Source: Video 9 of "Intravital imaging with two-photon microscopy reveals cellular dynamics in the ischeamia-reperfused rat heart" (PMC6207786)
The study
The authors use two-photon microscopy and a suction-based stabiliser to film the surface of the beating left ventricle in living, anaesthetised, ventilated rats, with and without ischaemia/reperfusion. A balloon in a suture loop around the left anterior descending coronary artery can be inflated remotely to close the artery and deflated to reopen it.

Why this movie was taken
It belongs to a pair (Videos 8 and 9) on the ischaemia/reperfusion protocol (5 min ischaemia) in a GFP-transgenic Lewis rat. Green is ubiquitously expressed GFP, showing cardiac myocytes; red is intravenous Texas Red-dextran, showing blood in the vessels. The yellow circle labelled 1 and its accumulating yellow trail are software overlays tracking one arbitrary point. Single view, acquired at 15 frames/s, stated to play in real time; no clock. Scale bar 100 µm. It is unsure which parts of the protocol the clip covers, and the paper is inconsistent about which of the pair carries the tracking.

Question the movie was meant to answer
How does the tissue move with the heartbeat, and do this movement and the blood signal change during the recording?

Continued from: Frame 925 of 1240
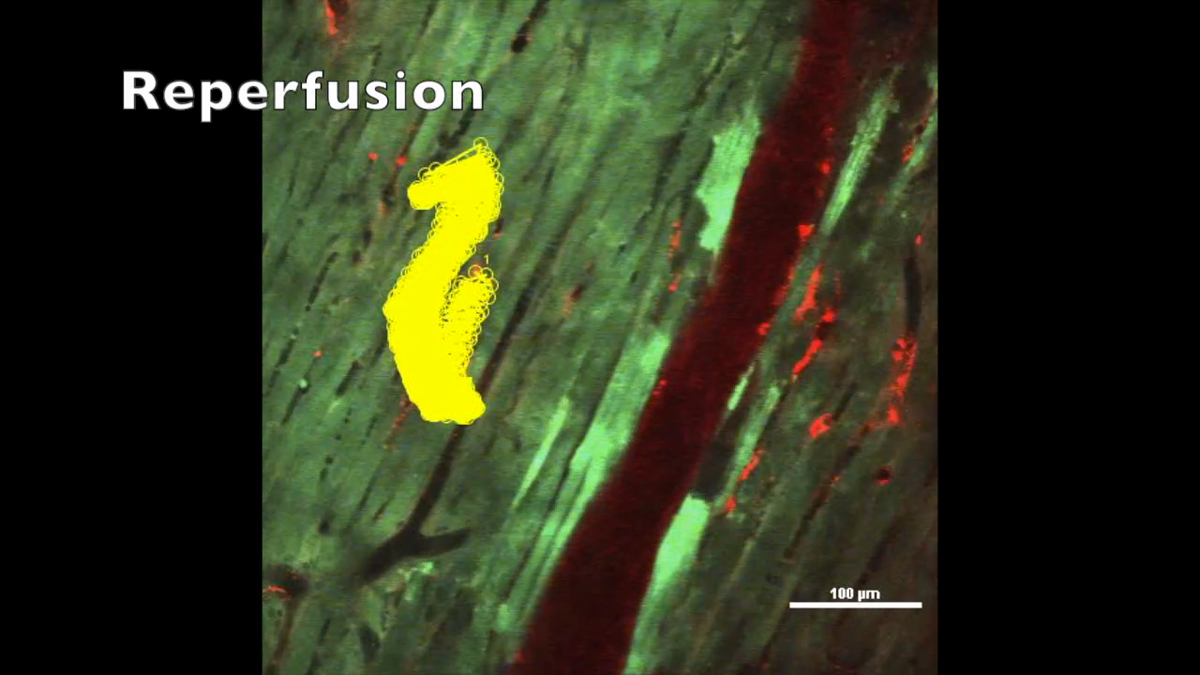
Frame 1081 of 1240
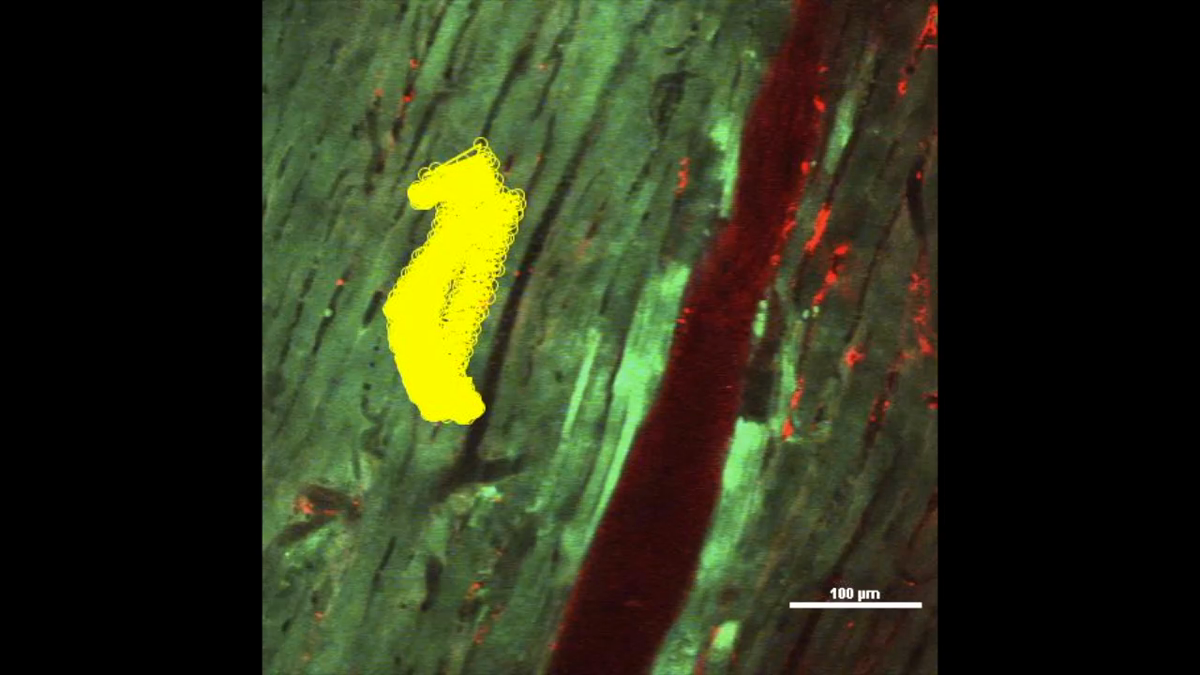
The reperfused wall keeps sliding back along its fibres at a steady pace and has now regained its pre-ischaemic position in that direction. Over about 5 s the myocytes, vein-like vessel and dextran deposits advance together by roughly 60–70 µm, but they still lie about 30 µm to one side of their old place, across the fibres. The tracked point's newest limb accordingly comes up beside its baseline band, not onto it. This slow, shared return fits a slackening loop and elastic recoil better than a sudden recovery of contraction.

Late in the interval a further sideways shift, largest in the lower tissue, leans the fibres and vessel more upright, as a beat caught mid-scan would. The branched channel's lower trunk fades while the dextran-spotted patch sharpens, so the wall still moves through the focal plane with each beat, though passive pulling could produce this. The narrow GFP-rich strip beside the vessel becomes beaded; the same strip and beads alternated with beat phase at baseline, so changing depth explains this better than myocyte breakup.

The vessel's width and dim dextran hold, and the dark channels do not fill, so no hyperaemic surge is evident.

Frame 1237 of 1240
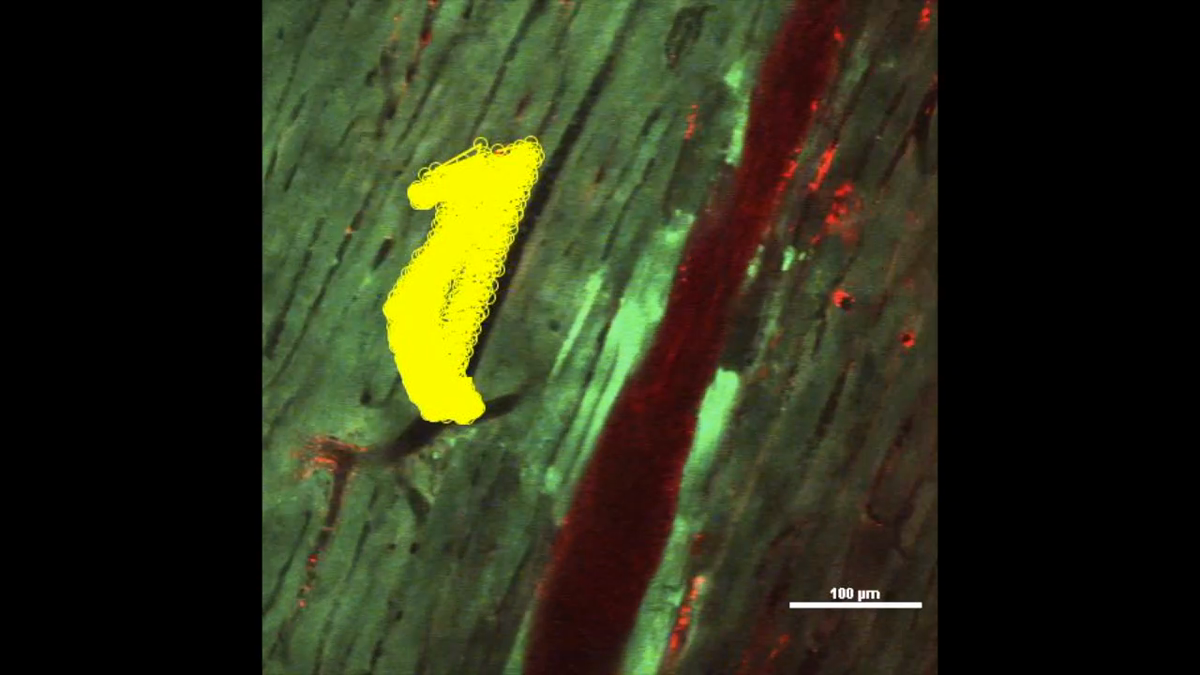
The reperfused wall slides past its baseline place and then settles. Myocytes, vein-like vessel and dextran deposits move another 35–45 µm together, along the fibres. Most of this comes in the first 3 s before the return stalls. At a matching phase the tissue now lies about 50 µm beyond its pre-ischaemic position along the fibres and about 40 µm across them, and the tracked point's trail has grown out past its baseline band. Such settling fits elastic recoil as the loop slackens, perhaps into a new resting position. The wall still swings about 35 µm, less than before ischaemia, so the ventricle is beating, but this cannot show whether these myocytes have regained their own shortening.

At the final extreme, the branched channel runs toward the dextran-spotted patch and appears to join it, supporting the connection I suspected at frame 235. The patch and its wall carry dextran while the channel's lumen stays dark, so lymphatic or unperfused vessel remains open. The vein-like vessel's upper lumen looks narrower, brighter and faintly streaked; moving red cells could produce streaks, but similar mottling appeared at this phase before ischaemia. No hyperaemia, leakage or widespread GFP loss is evident.

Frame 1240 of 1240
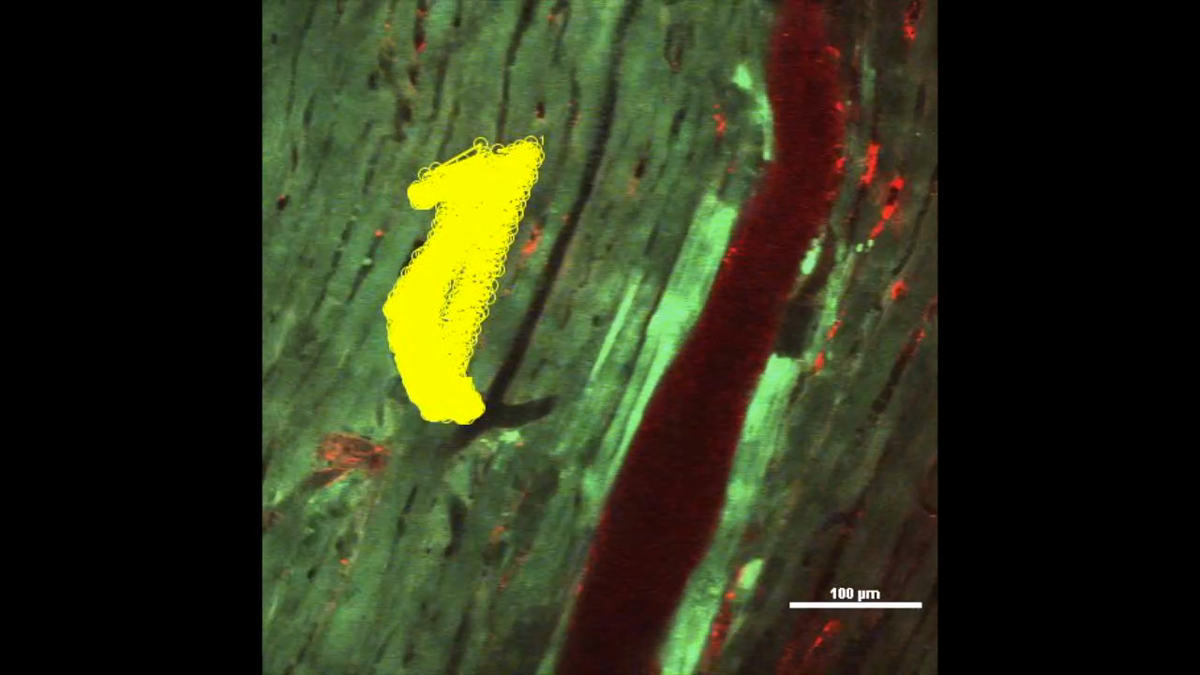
The reperfused wall makes one more swing of its beat in about 0.1 s. The GFP-rich myocytes flanking the middle of the vein-like vessel move about 45 µm, obliquely across the fibres. The same cells moved about 50–60 µm between matching extremes before ischaemia, so the beat's excursion has not fully returned. The ventricle's large-scale motion has survived, but stunned fibres, a wall held differently by the loop, or passive pulling by neighbours could all leave it smaller. The vessel's top moves less; its new bend probably reflects motion during the scan.

The branched channel's lower trunk leaves the plane again as its dextran-laced patch is cut at another depth. The vein-like vessel's lumen turns darker and smoother, losing its faint streaks. This repeats the baseline phase effect and weakens the case that they showed restored flow.

One GFP-rich myocyte still ends bluntly against a dark neighbour, perhaps at an intercalated disc; GFP is too large for gap junctions. Its sharp border gives no sign of leakage, but cannot exclude subtler injury.

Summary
Electrically coupled myocytes shorten together with each beat, and the ventricle's twist and translation carry this patch of wall along. Each acquired frame is shown about twice, so at 15 acquired frames/s the clip lasts about 40 s and the baseline rhythm is about 320–340 beats per minute. At baseline (0–10 s), the wall swings about 55 µm obliquely to its fibres, with about 45 µm across them, and also moves through the focal plane, returning without drift. By the "ischaemia" title (about 10 s), muscle and vessels have shifted together 90–120 µm, mostly along the fibres, and the swing then falls to about 30 µm. After a cut titled 15 min of ischaemia (about 20 s), the tissue lies about 60 µm further away, along and across the fibres. Reperfusion is titled at about 25 s, but the return starts 2–3 s earlier. The tissue then slides back steadily while still beating, which fits a loosening coronary loop and elastic recoil, though the loop is not visible.

The return overshoots: at a matching phase the final tissue lies about 45–50 µm beyond its baseline position along the fibres and 30–40 µm to one side. The vein-like vessel keeps its width and its dextran.

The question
The movie answers this for movement: a repeatable oblique swing (frames 16–244), a shift along the fibres and a beat excursion cut nearly by half with ischaemia (319–613), and a gradual return that passes baseline (925–1237). The late swing, about 35 µm over many beats (1150–1240), stays below baseline. Weaker myofilaments could explain the smaller swing, but neighbouring muscle and loop tension could too. The companion clip (Video 8) supports a mechanical part: there the wall slides and its swing shrinks while the balloon is captioned as inflating, and the frames titled 15-min ischaemia here are captioned as balloon deflation there.

The blood signal shows no lasting change. Dextran in the vein-like vessel brightens and darkens with beat phase or depth (235, 244, 1237, 1240); it dims about 10–15% while the tissue is displaced and recovers as it returns, which position in the field or depth could explain. Labelled plasma can also be stagnant, so flow, ischaemia and reflow cannot be judged from it. Cuts hide the onset, and the 15-min title conflicts with the stated 5 min and with Video 8's "5-minute ischaemia". Video 8 ends with a view titled 15-min reperfusion in which dextran pervades the muscle and much myocyte GFP is gone; this clip shows no such change and probably stops before that stage.

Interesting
First, a branched channel stays almost free of dextran before, during and after ischaemia, yet appears to join a dextran-laced patch (frames 235, 1237, 1240). It could be an epicardial lymphatic whose wall cells have taken up leaked dextran, or an unperfused vessel. My confidence in lymphatic is low to moderate. LYVE-1 together with Prox1 staining (the pair recommended in PMC3926219), or a fresh differently labelled dextran, would test this.

Second, concentrated dextran lies along small vessels from frame 1 and moves with the muscle. Macrophages, pericytes or endothelium may have internalised it, or it may be stuck plasma. I am fairly sure it is attached, but unsure of the cell. CD68, NG2 and CD31 staining with lysosomal labelling would help.

Third, myocytes beside the vein-like vessel differ sharply in GFP, with blunt boundaries lasting throughout. Transgene silencing is likely, and the boundaries may be intercalated discs; depth contributes to apparent changes. Z-stacks, GFP transcript measurement and connexin-43 or N-cadherin staining would test this.

